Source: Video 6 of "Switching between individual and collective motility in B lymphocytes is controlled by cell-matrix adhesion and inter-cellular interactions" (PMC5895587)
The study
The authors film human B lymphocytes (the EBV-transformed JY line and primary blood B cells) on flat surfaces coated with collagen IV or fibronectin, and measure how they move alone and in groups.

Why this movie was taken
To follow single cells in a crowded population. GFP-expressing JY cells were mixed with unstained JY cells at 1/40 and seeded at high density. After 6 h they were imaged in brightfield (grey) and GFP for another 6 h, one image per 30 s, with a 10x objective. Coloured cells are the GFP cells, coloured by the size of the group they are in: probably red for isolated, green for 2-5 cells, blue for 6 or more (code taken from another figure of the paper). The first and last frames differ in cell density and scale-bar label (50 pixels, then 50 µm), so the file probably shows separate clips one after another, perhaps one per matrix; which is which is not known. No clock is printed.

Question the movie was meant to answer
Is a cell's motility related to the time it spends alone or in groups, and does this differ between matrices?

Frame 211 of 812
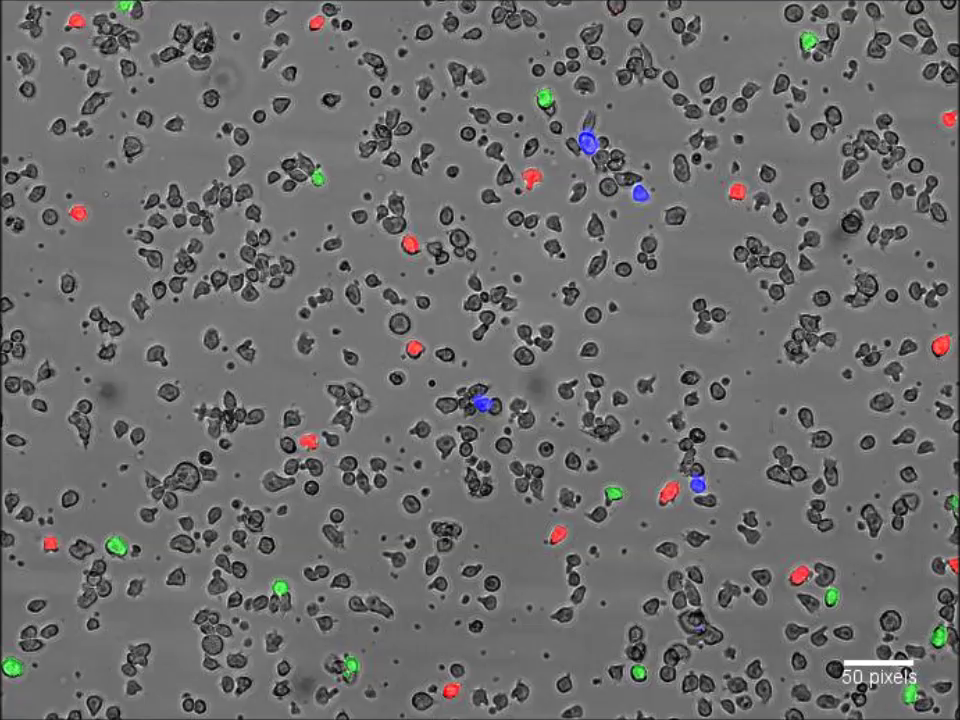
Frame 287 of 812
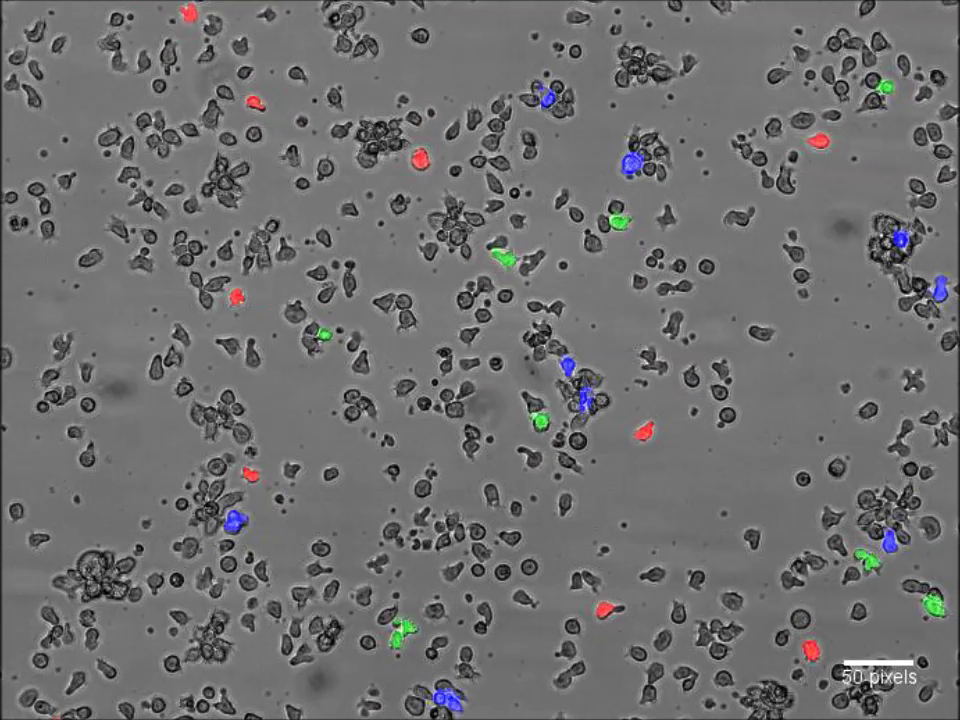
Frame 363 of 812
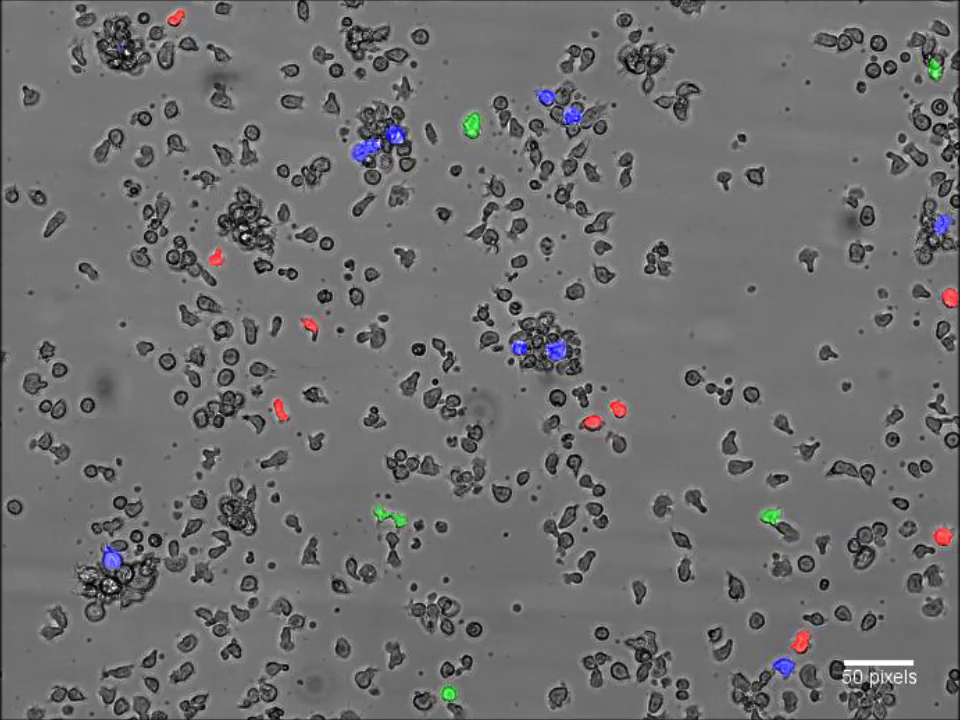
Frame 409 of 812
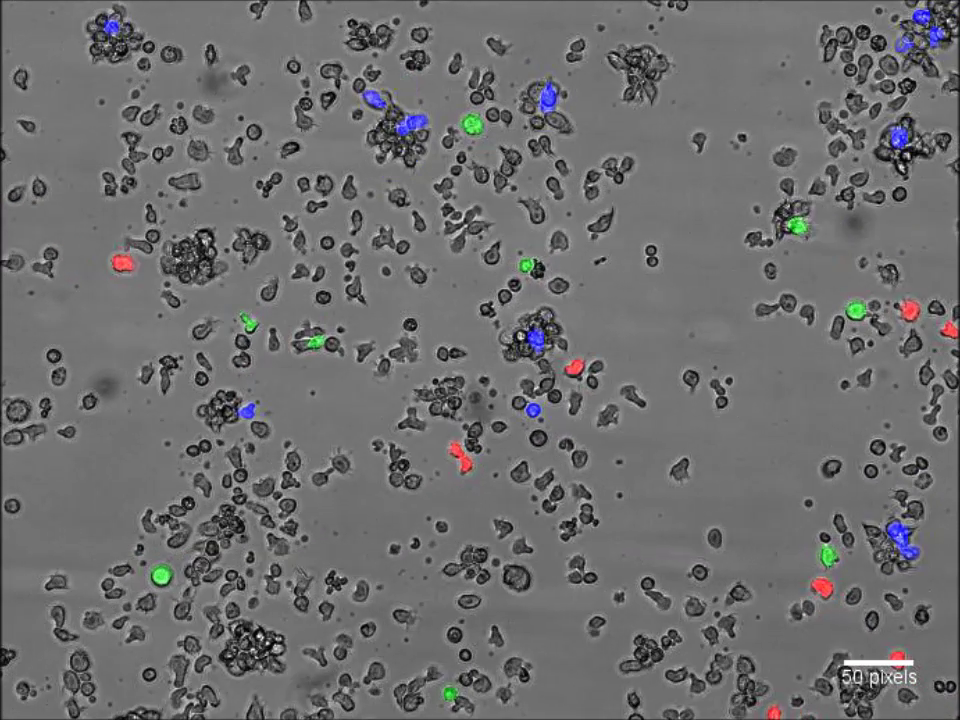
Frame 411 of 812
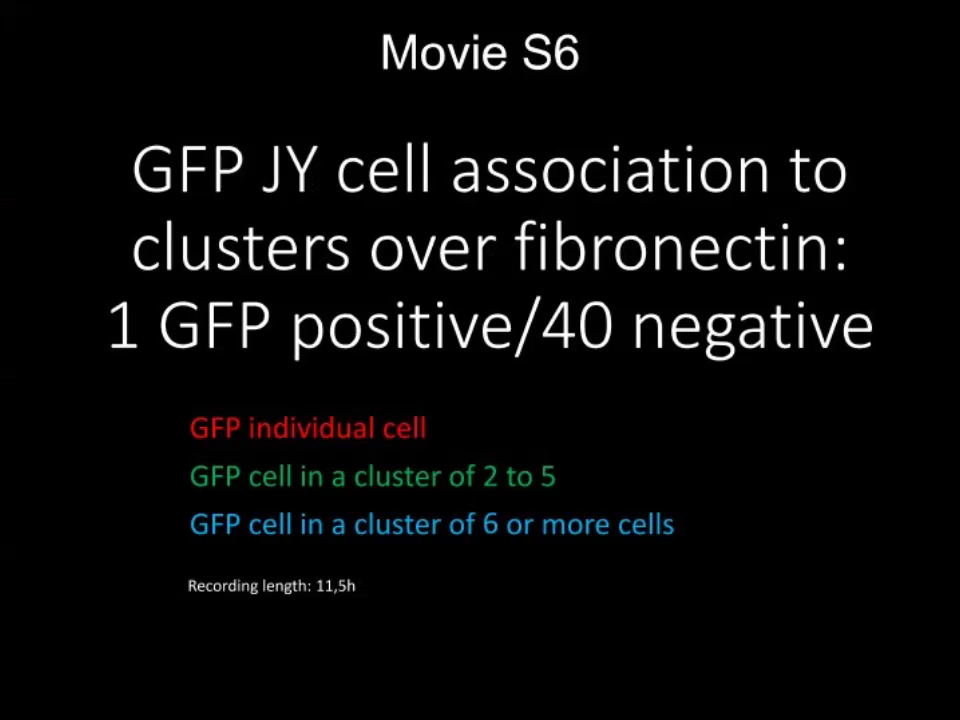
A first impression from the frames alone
Sisters remain joined end to end and crawl as a pair for about 11 h after division. The earlier notes follow two daughters of one GFP division that stay joined end to end through the rest of the clip, and the late contact sheets still show a two-lobed GFP pair below the central cluster. Around them, other contacts form and break within minutes to hours. In other cells abscission usually takes a few hours at most, so an 11-h link is long even if the true time is half that (established knowledge plus inference). The link may be a persistent midbody bridge or rear-to-rear adhesion. If common, an aggregate partly begins as unseparated kin, and 'group of 2–5' would include cells that never met by migration.

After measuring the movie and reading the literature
One pair of sister B cells stays joined
In one of two divisions that could be followed, the two daughter B cells stayed together end to end for the rest of the clip (186 frames, about 11 h or 5.6 h depending on which stated clip length is right), and the movie's colour code called the pair a single cell in about half the frames.

What could not be tested comes first: no marker shows what joins the cells, only every second frame was available, and only two divisions on collagen IV could be followed to an outcome. One pair of sisters stayed together to the end; the other did not.

The pair that stayed comes from a round GFP B cell that divides at frame 223. Its daughters are followed as a two-lobed object to frame 409, with GFP masks less than 4 pixels apart in 81 of 85 measured frames. Where the masks part at 387, brightfield shows a thin dark strand across the gap. The same measure does detect parting in another GFP pair. Three things count against perfect continuity: at 249 no strand is resolved between the rears; at 263 only one body is visible; and at 269-273 a neighbouring GFP pair shows only one member, so a swap is improbable but not excluded. From 289 to 409 the pair is two-lobed in all 61 sampled frames.

The clock is uncertain. The title card says 12 h, as does Fig S6, giving about 11 h of linkage; the Methods and Fig 5 legend say 6 h, giving about 5.6 h.

Two explanations remain close. Necks that stretch, fold and do not part favour a persistent cytokinetic bridge (about 50%). But on collagen IV these cells normally adhere by their rears, and another GFP pair stayed together for about 52 frames, so plain adhesion between sisters is almost as likely (about 40%). The cause is untested.

The second division, an unstained cell at about 239, gave sisters that appear to part at about 309-317, judged by eye. So the reader's idea that aggregates partly begin as unseparated kin is an inference from one long and one shorter example, with no rate.

One consequence is seen directly. The pair is labelled red, "individual", in 44 of 85 frames, green in 33 and blue in 8. The label comes from masks on a binarised brightfield image. Thus one two-cell object is scored inconsistently. Among about 90 collagen cells in Fig 5D, any effect on the published result is probably small (inference).

The source text and supplement contain no mention of mitosis, daughters or sisters. Bridged leukaemic B-cell doublets (PMC5908127) and tension-delayed abscission in epithelial cells (PMC9730121) are known, so this is a filmed single case of a known kind.

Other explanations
1) Rear-to-rear (uropod) adhesion after completed abscission, about 40%. For: the source names uropods as the preferred site of stable adhesion on collagen IV; unstained two-lobed pairs occur nearby; a GFP pair first seen as separate cells then stayed together up to about 52 frames. Against: this pair lasts about 3.5 times that and about 2.5 times the other sisters (70-78 frames); but these are single comparisons, and durations of ordinary contacts were not measured for the population.
2) Partner swap or parting and re-meeting, about 8%. For: weak points at f249-251 and f263-275. Against: small steps and other GFP cells tens of pixels away at f263-273.
3) One elongated or binucleate cell, about 2%. Against: two separate bodies in nearly every frame and 1.5 times the mother's area.

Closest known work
Nearest: PMC5908127 (opened at keyword passages): blood leukaemic B cells found as doublets joined by a cytoplasmic bridge, stopped before abscission. Same: linked B-cell doublet. Different: leukaemia, shown by staining in the passages read; no division-to-doublet film or crawling seen there.
PMC5895587 (source, opened): uropod-to-uropod adhesion on collagen IV; same geometry, no sisters.
PMC9730121 (opened at keyword passages): review; tension on the bridge can inhibit abscission in epithelial cells.
PMC8699595, PMC4855533 (abstracts only): trapped chromatin delays abscission.
Five searches found no equivalent film. What is left as new: one filmed JY sister pair staying together and crawling for hours, and its unstable size label.

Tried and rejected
First followed the wrong GFP doublet near (430,375), two cells meeting and parting. Unanchored tracking jumped to another pair at f279 and was redone. Circle detection gave mostly still or dead round cells, so no rate of sister separation was obtained. Earlier wording that the label "mostly" scores a single cell, that the pair has a fixed maximum length, and that ordinary contacts reliably dissolve sooner was dropped as wider than the counts.

